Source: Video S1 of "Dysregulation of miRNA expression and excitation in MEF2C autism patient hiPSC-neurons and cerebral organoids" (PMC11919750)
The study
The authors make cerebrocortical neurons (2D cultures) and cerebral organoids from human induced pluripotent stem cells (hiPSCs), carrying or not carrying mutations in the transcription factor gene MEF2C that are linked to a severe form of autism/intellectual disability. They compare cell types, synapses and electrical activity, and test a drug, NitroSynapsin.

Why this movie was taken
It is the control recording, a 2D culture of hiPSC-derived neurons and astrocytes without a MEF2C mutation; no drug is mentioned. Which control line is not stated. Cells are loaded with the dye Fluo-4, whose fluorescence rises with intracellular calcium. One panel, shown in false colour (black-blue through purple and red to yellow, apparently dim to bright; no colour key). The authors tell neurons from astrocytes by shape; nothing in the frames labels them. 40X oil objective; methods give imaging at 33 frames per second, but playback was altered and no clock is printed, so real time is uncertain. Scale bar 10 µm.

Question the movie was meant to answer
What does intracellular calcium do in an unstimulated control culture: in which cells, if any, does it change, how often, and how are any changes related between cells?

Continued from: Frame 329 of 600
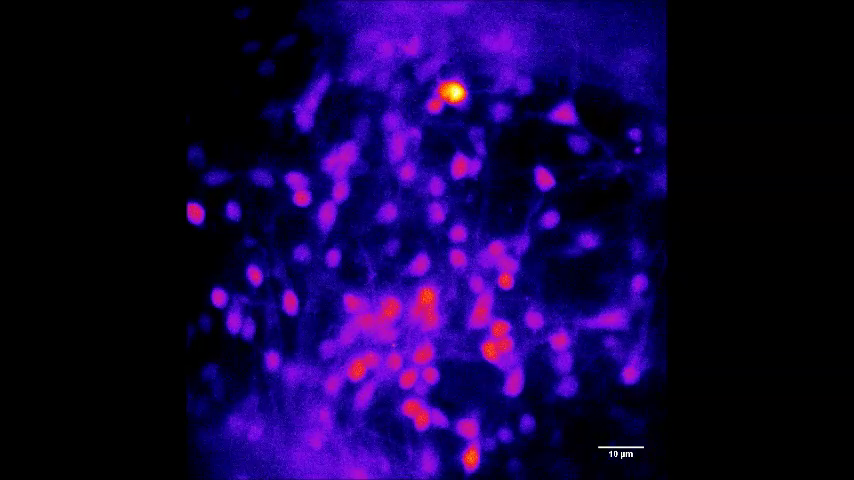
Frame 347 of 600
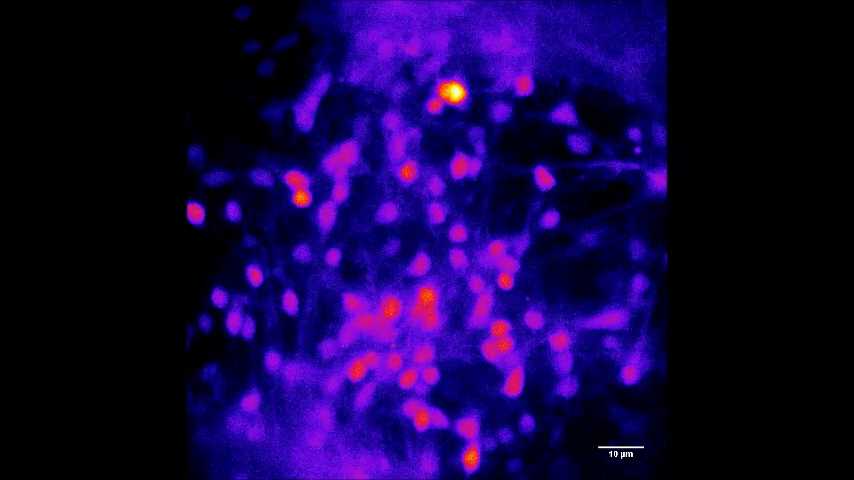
The culture falls quiet and then recruits another scattered set of cells, mostly within frames 341-344. The right-edge soma and crossing neurite light together along their visible length, another clear pairing that fits action potentials invading the whole cell faster than the frames can resolve. A small upper soma, a lower-left soma, one below the trio right of the cluster and the upper cell of the touching left-hand pair rise in the same window. The lower cell of that pair and a mid-field soma follow by 347, so this pair can also fire nearly together. Onsets this tight across distant cells rule against a creeping wave. Shared synaptic drive is possible, but only about seven of 68 cells join, no more than independent firing would produce.

The angular neuron skips this event: its soma and processes dim slowly through 347, while the faint cell in the sparse area fades nearly to invisibility. In the trio, the raised soma also recovers by 347 while its neighbours hold steady, so spiking probably ended in that cell alone.

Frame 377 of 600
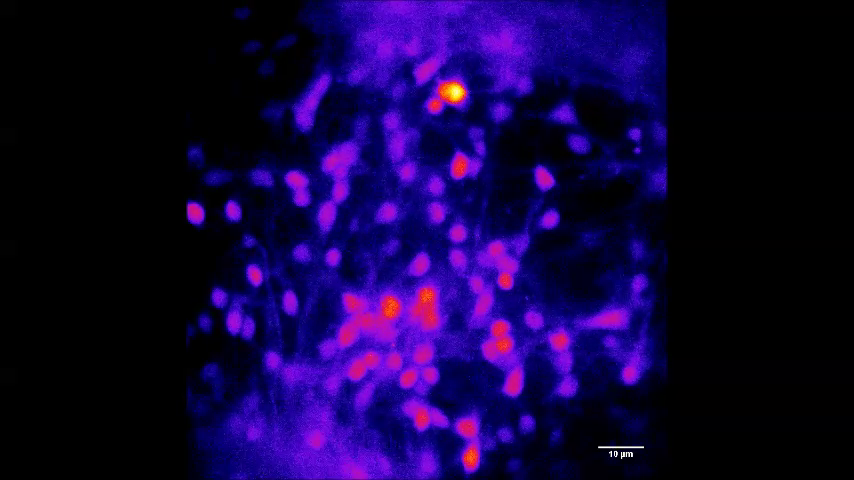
The group that fired around frame 341-344 recovers while a staggered succession of other cells activates, so the earlier event does not spread through the culture. The touching left-hand pair and mid-field soma dim by about 357, and the right-edge soma and crossing neurite fade together, again fitting one neuron clearing its load.

The oval soma below the angular neuron rises by 357, peaks near 362 and fades by 372, yet the angular neuron stays quiet. This weakens the relay I suggested near 313-321, although a real synapse could fail or stay below spike threshold.

The wedge-shaped cell and its tapered process brighten by 362, and a nearby soma is strongest at 367. Local synaptic recruitment or chance could produce that order. A lower-right soma flashes at 352, whereas the upper elongated cell rises by 357 and stays raised through 377, probably through continued spiking. By 372-377 a blurred lower-left cell and a soma on the cluster's edge are also up, followed by another mid-field soma at 377.

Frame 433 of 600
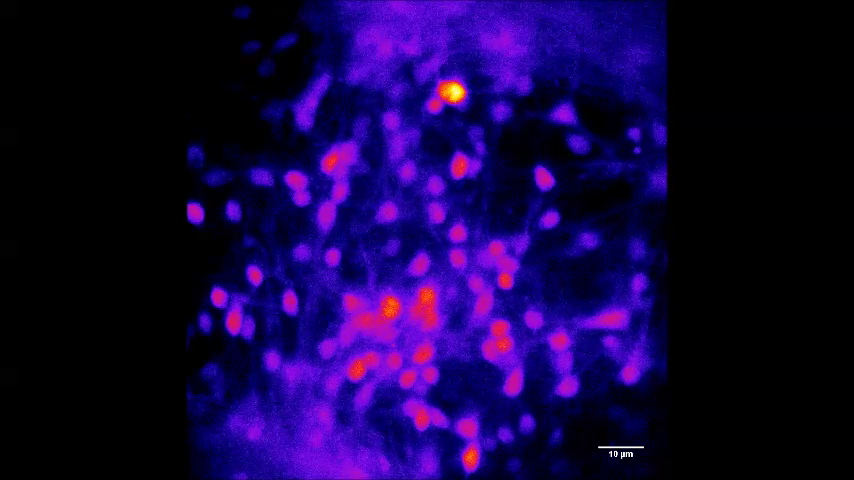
The network keeps its staggered pattern, with the angular neuron firing again after a long silence and most cells staying out. Its soma and processes brighten by frame 414, about 92 frames after its last burst, and are dimming by 433. This rise takes about seven frames and its fall is slow, against three frames and a quick recovery at the start, as if spikes now build calcium more gradually and pumps clear it less quickly. The wedge-shaped cell, which had been clearing its earlier load through 405, rises in the same window, as it did near 170 and 258, so some shared synaptic drive is plausible, although it also fires alone. The faint cell in the sparse area does the opposite: it is active at 386-396, weak at 414 and up again at 433, which further weakens its link with the angular neuron.

One soma of the apposed upper-left pair rises near 386, 405 and 433 while its partner changes little, probably reflecting repeated spike bursts in that cell alone. A lower-left soma rises by 405 and stays high, and a near neighbour joins only at 433. The upper elongated cell recovers by 405, so its sustained rise was reversible.

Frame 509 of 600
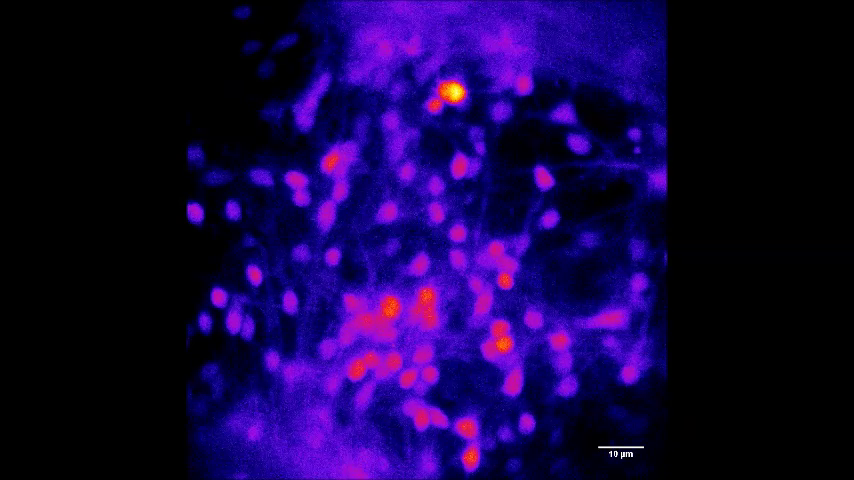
The angular neuron bursts again, and the wedge-shaped cell rises with it for at least the fourth time, after about 170, 258 and 414, so shared synaptic drive between them is now more plausible, although the wedge-shaped cell's solo events still count against tight coupling. The neuron dims through 471, its soma and processes are bright at 484, about 63 frames after its previous burst, and both fade by 509. The oval soma below it is bright at 446, before that burst, and again at 496, after it. That changing order gives little support to a fixed relay.

The right-edge soma and crossing neurite light together at 446, fade by 471-484, and light again at 509, further supporting one repeatedly firing neuron. Elsewhere, cells take isolated turns: the upper-left margin cell at 458, an upper mid-field soma at 471 and a small upper soma at 509. The lower-left soma raised since about 405 sinks only slightly and is still well above its earlier baseline at 509, whereas the neighbour that joined at 433 recovers by 458-471. Continued spiking, slow clearance or a slower type of signal could hold the first cell up. No culture-wide burst appears.

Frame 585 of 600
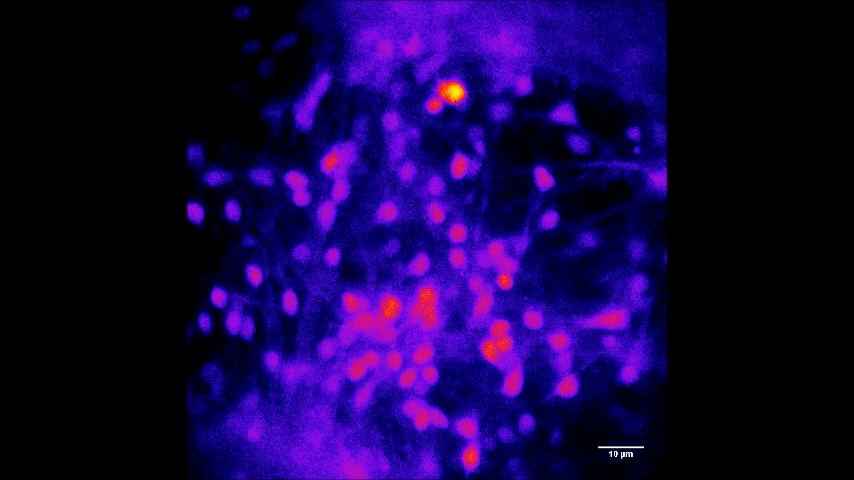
The culture keeps rotating activity among single cells and small groups to near the end, still without a culture-wide burst. The trio right of the cluster shows this best: the member active at 509 fades through 534, fires again near 538-540 and 552, and its left-hand contact switches on only at about 555 and stays raised to 585, while the third changes little. These offset onsets suggest separate drive to each cell, though a synaptic link is not excluded.

The angular neuron fires three more times, near 530, 560 and 581, but weakly: each rise is only about a seventh or less of its first. Its bursts have therefore become small rather than simply rarer. The wedge-shaped cell rises near the last two of them.

A lower-right soma fires at 522-534, recovers by 560-572 and fires again at 585, with fine processes showing during both events, which favours a neuron whose spikes load soma and neurites. The right-edge soma and crossing neurite dim by 547 and light together again at 585, another repeat of their pairing. The lower cell of the touching left-hand pair rises at 534 while the upper barely changes.

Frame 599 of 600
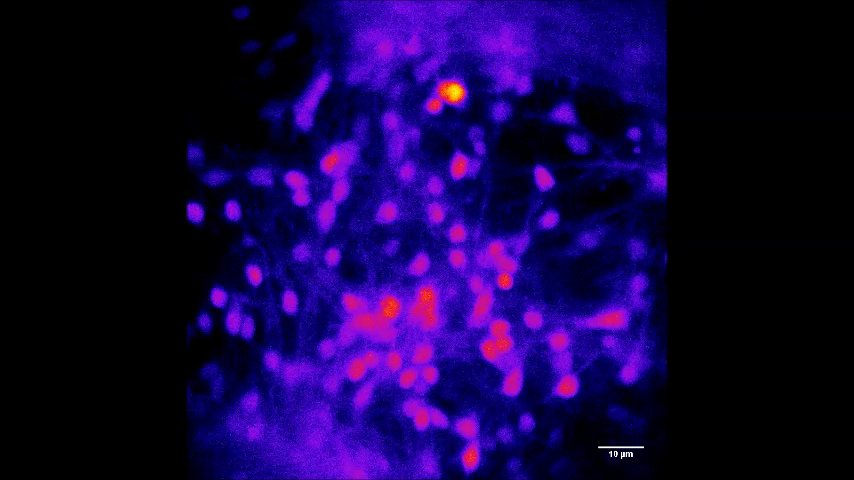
The culture ends as it ran, with cells recovering or firing singly and no shared burst. The right-edge soma and crossing neurite dim together through 599, as expected if one neuron is clearing its load. The angular neuron also drifts down from its weak burst near 581. A soma to the right of the trio and a left-hand soma fade as well.

The lower-right soma brightens again by about 594-599, soon after its frame-585 event, with a fine process still visible; a second spike burst before full clearance is likely. A blurred lower-left cell rises from about 585 and is distinct by 589, too defocused to classify. In the trio, the raised left member keeps declining gradually, probably as its load clears.

Over the recording, unstimulated cells repeatedly generate reversible, mostly staggered calcium transients, which become fewer and smaller toward the end. Occasional scattered groups, above all near frame 199, suggest weak synaptic coupling, but imaging alone cannot prove those connections.

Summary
Unstimulated cells in this control culture repeatedly raise and clear calcium, mostly on their own schedules. Early transients rise in about three frames and fall more slowly, as expected when spikes open voltage-gated channels and pumps then remove the load. Voltage was not measured, but in similar human co-cultures tetrodotoxin abolished calcium oscillations (PMC5098163). The angular neuron shows this best: its soma peaks near frames 18, 34, 60, 95, 131, 170, 262, 327, 419 and 482, then weakly near 530, 560 and 581. A right-edge soma and a long neurite brighten and dim within about a frame of each other throughout, so they probably belong to one neuron.

Scattered groups become active near frames 14-21, 52-60, 73-79, 193-204 and 341-347, then recover without recruiting the rest. Only the group at 193-204 (about 18 of 68 measured cells) clearly exceeds what independent firing would give; the one at 14-21 is borderline. A few cells behave differently: an elongated upper-middle body climbs over tens of frames from about 183 and sinks after 240, and the far-left soma stays raised for very long periods. These are the best astrocyte candidates, though prolonged spiking or slow clearance could explain the far-left soma. Real durations are unknown because playback was altered.

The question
The movie answers this partly. It clearly shows spontaneous, reversible transients in many cells, probably mostly neurons. Measured cells show a median of five to six transients in 600 frames, from none to about 20; the angular neuron's gaps range from 16 to 92 frames. Rates per second cannot be given.

Relations between cells are mostly staggered, with partial groups. No culture-wide burst or convincing travelling wave occurs: cell pairs correlate weakly (mean about 0.13). The paper's MEF2C-mutant movie, measured the same way, gives about 0.51 and a field-wide peak roughly every 20-25 frames. These are single recordings. The movie cannot establish synaptic connections or reliably distinguish astrocytes from neurons.

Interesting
1. Activity runs down. The angular neuron's transients shrink from about 130% above baseline to about 50% by frame 419 and less later, while its rise slows from three to seven frames and its fall slows too. Across cells, detected onsets fall from about 86 to 18 per 100 frames, although smaller events are also harder to detect. Light damage, dye loss, weaker clearance or lower excitability could each contribute. Confidence is high in the decline, low in the cause. Dimmer light, intermittent imaging and patch-clamp recording would test this.

2. Touching cells often act separately: the left-hand pair (224, 245, 270, 281, but nearly together at 344-347) and the trio right of the cluster (313-329, 538-560). Strong electrical coupling therefore seems unlikely, though weak coupling or partly shared input remains possible. Confidence is moderate. Paired recordings, dye transfer and gap-junction block would test it.

3. The wedge-shaped cell starts to rise within about five frames of the angular neuron in six of its ten transients, including near 170, 414 and 484, which random time shifts match in only about 1 in 100 cases. It also fires alone (281, 300, 362). They may share intermittent synaptic input. Confidence is low to moderate, because this pair was picked from many. Longer recordings, then blocking glutamate receptors or stimulating one cell while recording the other, would separate coupling from chance.

